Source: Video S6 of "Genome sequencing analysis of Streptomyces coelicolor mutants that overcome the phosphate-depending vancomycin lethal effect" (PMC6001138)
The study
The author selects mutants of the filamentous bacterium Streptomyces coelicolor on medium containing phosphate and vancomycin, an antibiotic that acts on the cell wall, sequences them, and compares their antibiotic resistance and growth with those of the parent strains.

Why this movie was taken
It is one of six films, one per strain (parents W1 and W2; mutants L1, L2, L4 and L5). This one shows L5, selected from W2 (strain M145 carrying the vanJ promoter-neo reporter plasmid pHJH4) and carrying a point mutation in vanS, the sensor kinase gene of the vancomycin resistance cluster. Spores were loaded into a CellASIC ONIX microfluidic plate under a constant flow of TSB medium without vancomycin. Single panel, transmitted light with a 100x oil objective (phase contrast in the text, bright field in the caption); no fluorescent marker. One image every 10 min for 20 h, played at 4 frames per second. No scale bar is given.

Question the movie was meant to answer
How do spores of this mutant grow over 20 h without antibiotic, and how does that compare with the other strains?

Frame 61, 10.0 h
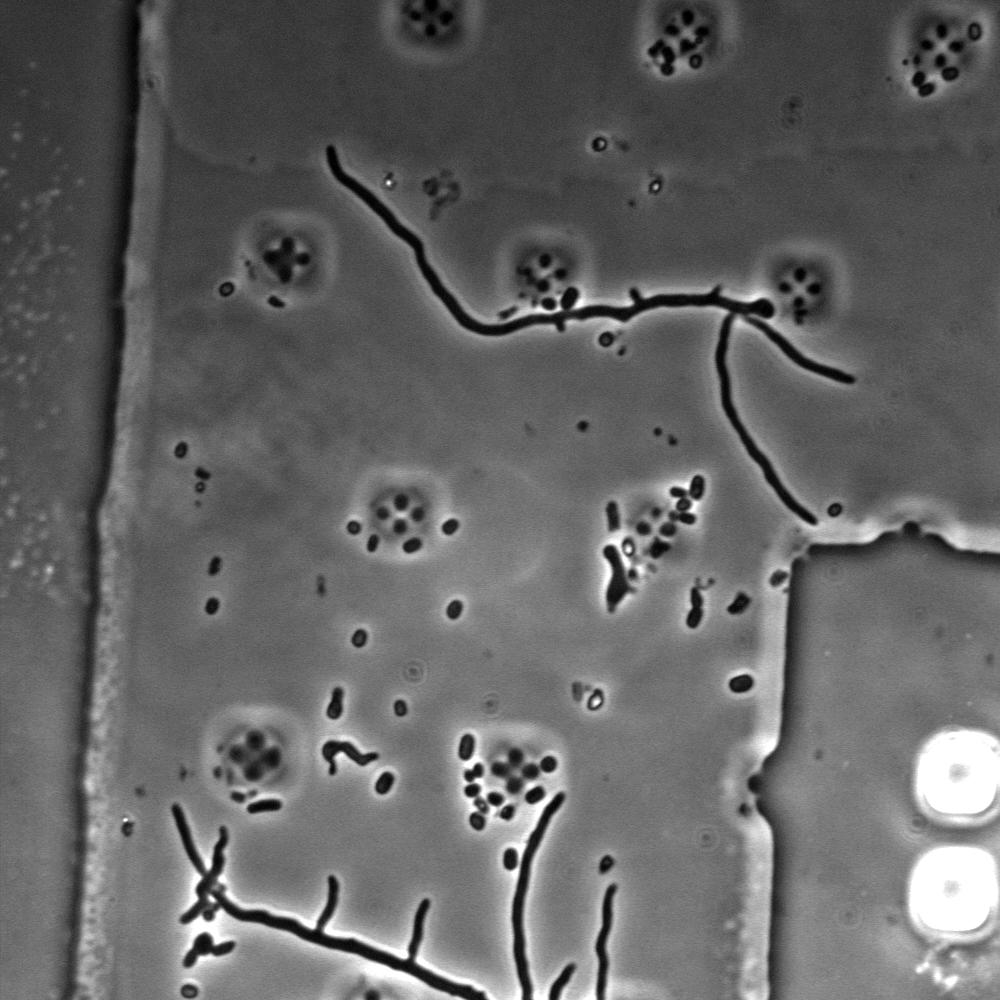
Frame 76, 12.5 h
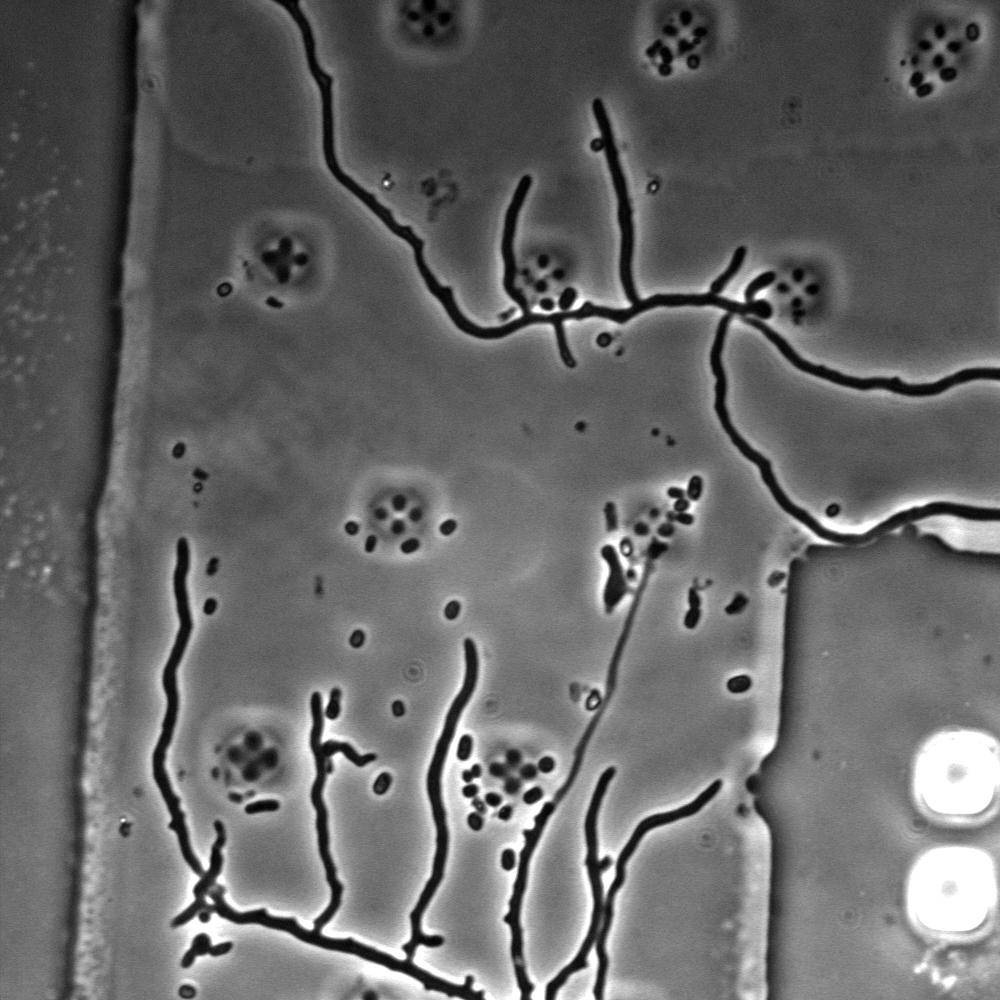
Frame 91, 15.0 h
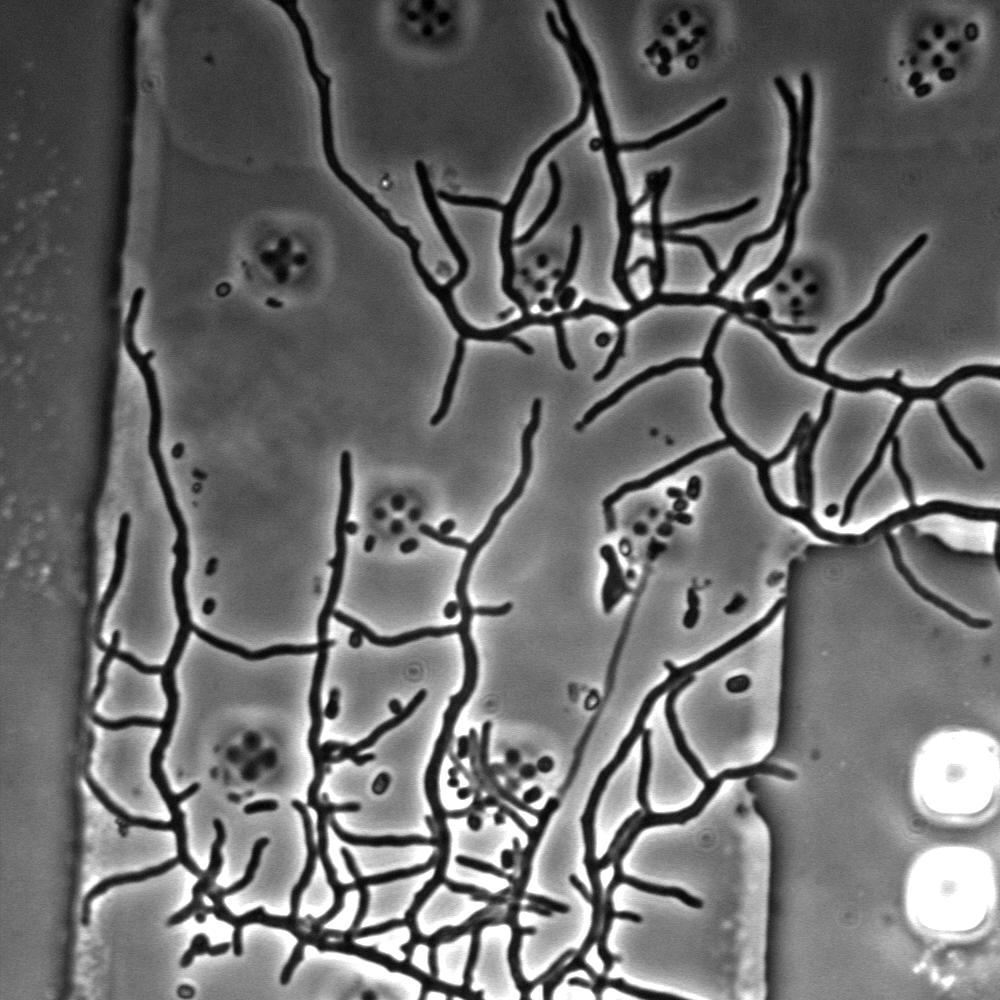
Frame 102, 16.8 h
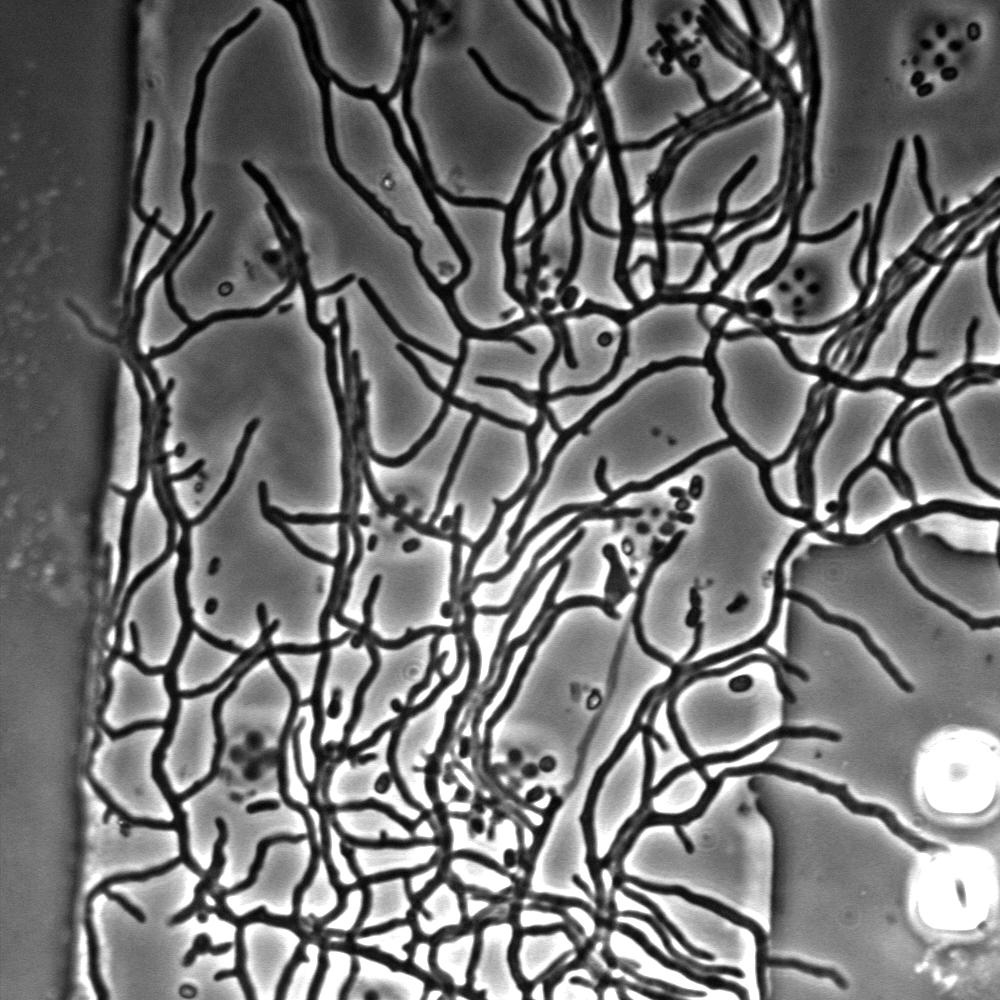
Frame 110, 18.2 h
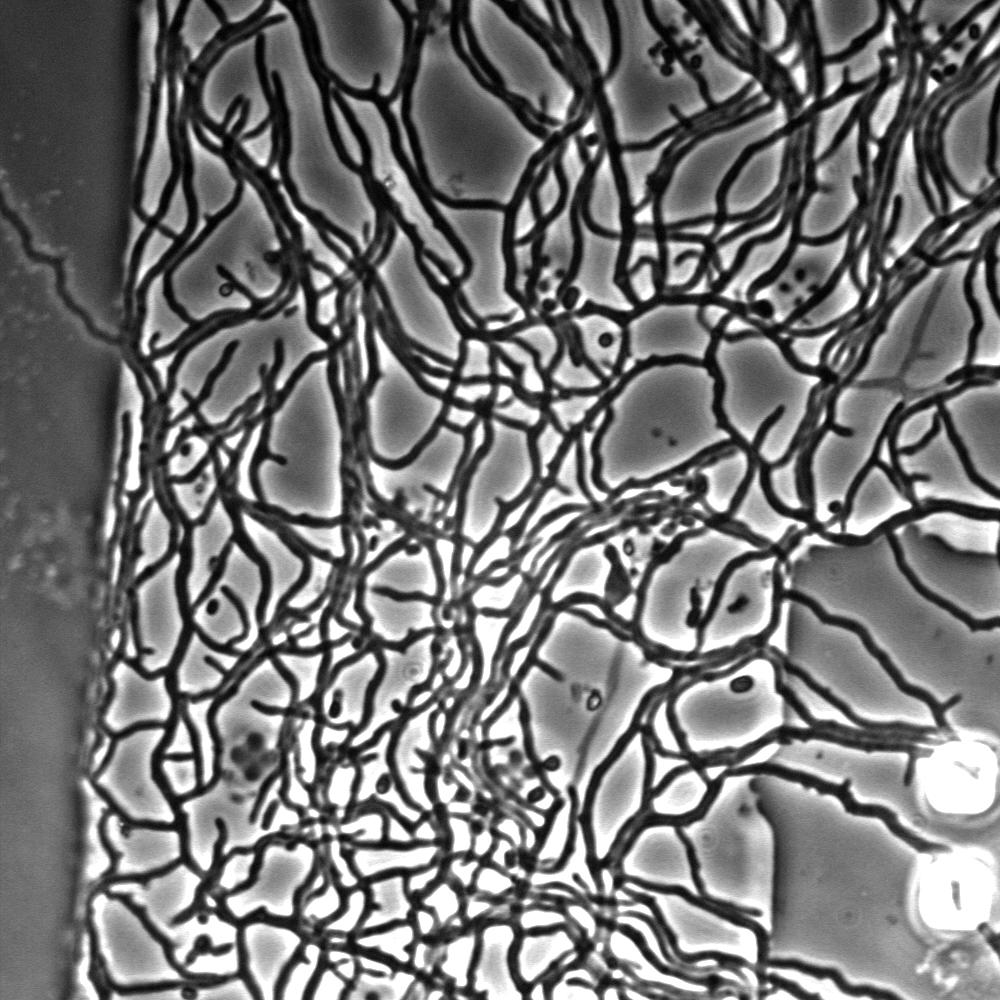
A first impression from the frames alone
Unconnected hyphae slow together, then branch almost together. Seen: tips in hyphae with no visible connection gain little ground between about 11.5 and 12.5-13.0 h. Side outgrowths then appear along most trunks by 13.7 h, and main tips advance strongly again by 14.8-15.0 h. Established: Streptomyces branch sites form from DivIVA foci, and impaired tip wall synthesis can promote new sites. Inference: a transient shared change (flow, oxygen, temperature, medium) slowed tips while lateral polarity sites kept forming, and these grew out on release. My earlier comparison found no such dip at this hour in W1, W2 or L4, so a fixed developmental stage is unlikely, though a strain-specific response is not excluded.

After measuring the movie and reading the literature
A run-wide stall precedes a branching burst
All the measured threads of this bacterium slowed together for about an hour and side branches then grew out, and a second strain, filmed in what was very probably the same microscope run, did the same at the same moment, so the trigger most likely came from the growth conditions.

What cannot be tested comes first: there is no instrument log, no wild type in the same run and no polarity marker, and tips were not tracked in the four films without a stall. The kind of disturbance is therefore inferred.

The first reader saw separate L5 hyphae slow together and then branch together. The pixels agree. Six of six usable tips, from the upper mycelium and from the hyphae connected to or entering from below, fell to 2.5-6.5 px per frame at frames 75-77, from 12-17 at frames 70-73. Five of five that could be followed recovered to 12-16 at frames 78-82. Bumps existed by frames 74-76 and grew out along most trunks at frames 79-82. Endpoints rose from 26 to 46 between frames 78 and 83, but over the longer series this looks like catch-up, not proven hyperbranching.

The decisive evidence is in L1, which the reader did not compare. The stage's small random jumps fingerprint a run. L5 and L1 match at r=0.92 with a 10-frame offset, and at 0.75 before the stall; films of different runs never exceed 0.34. In L1 five of five usable tips stall at about frames 81-88, and branches grow out from frame 89: the L5 event on a shared clock. W1 and W2 share another run; L2 and L4 probably a third (r=0.53). Their lack of a visible stall says the event belongs to one run, not that it is specific to L5.

A run-wide external cause is thus well supported, from one event in two films. L1 had about three times the hyphal area at that moment and stopped somewhat earlier, yet was released together with L5. I infer interrupted medium flow, later restored, at about 45%; osmotic or temperature change remains open. Both strains carry the same VanS change, so an allele-specific sensitivity is untested.

Counter-evidence: the area index also dips in W1 and W2, in W1 through an optical change with tips advancing. A depth-of-arrest rule for tip fate is weak: in L1 two of four judged tips stayed stopped and two moved on.

The paper states constant pumping and reports only slower L2 and L4 growth. The nearest known behaviour is arrest followed by lateral branching after osmotic upshift in this species (PMC10117811). What is left as new is small: an unreported, probably instrumental stall in the L1 and L5 films, and a caution against reading their growth and branching after about 12 h as strain properties.

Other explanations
1. Osmotic change (about 20%, one kind of external cause): upshift gives 2-3 h arrest, then lateral hyperbranching with attenuated main tips; downshift gives 30 min arrest and tips resume. Here the stall is about 1 h and outcomes are mixed, matching neither fully. 2. Temperature dip (about 15%): does not readily explain the earlier L1 stop. Flow, osmotic, temperature and unspecified external causes (about 10%) make up the 90%. 3. Strain-specific or developmental stage alone (about 5%): against, common clock time at different movie times and densities. Both films carry the same VanS Gly77Asp change, so an allele-specific SENSITIVITY to the disturbance is untested. 4. Signal or connection through the mycelium (about 2%): would need to link two strains; separate chambers are assumed, not stated in the passages read. 5. Focus, drift or segmentation (about 2%): area dips in W1 (frame 70, -0.214/h) and W2 (frame 50, -0.199/h) are as large as L1's (-0.176/h), so the area index does not discriminate. In W1 the hyphae turn grey while tips keep advancing, so that dip is optical; W2's was not viewed frame by frame. The finding rests on tips, which do stall. 6. Light damage (about 1%): no intensity change; not directly testable.

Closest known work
Nearest opened: PMC10117811 (passages), a review reporting Fuchino et al. 2017 (PMC5165099, not opened). Same: shared arrest in S. coelicolor in a growth chamber, followed by lateral branching, with some main tips staying stopped; that response does not need AfsK, Scy or FilP. Different: here an unplanned stall of about 1 h, cause unknown, and most tips resume. Left as new: only that this happened unreported in the L1 and L5 films of this paper, and possibly the mixed tip fates. PMC3297577 (passages): DivIVA foci split from tips to set branch sites; no arrest tested in the passages read. PMC13432765 (passages): AfsK overexpression dismantles the tip polarisome and gives multiple new ones. PMC6727546 (opening only): analysis of Streptomyces microfluidic films.

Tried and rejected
Against or limiting my reading: (a) the area dip index does not separate L1 from the optical dips in W1/W2 or the late saturation in L2; (b) L1 area growth falls steadily with crowding from about frame 50, so its area minimum alone is weak; (c) endpoint counts 12, 20, 46, 68 at frames 60, 70, 83, 92 stay near one long-term trend, so the burst may be catch-up and hyperbranching is not shown; (d) jitter match is weaker on the second axis (0.48); (e) within L1, 2 of 4 tips restarted, against a simple depth rule; (f) bumps start before release in L5 and L1 also had a few branches by frame 80-82, so branching is not purely a release event. Failed methods: a check printed nothing and was replaced by; tracks b and f in a check, h in a check, and F and G of L5 in a check were discarded; all tracks stop at the drawn path end. A 2.4 px stage step at L5 frame 76 / L1 frame 86 coincides with the lysis, but similar steps recur, so it was not used.

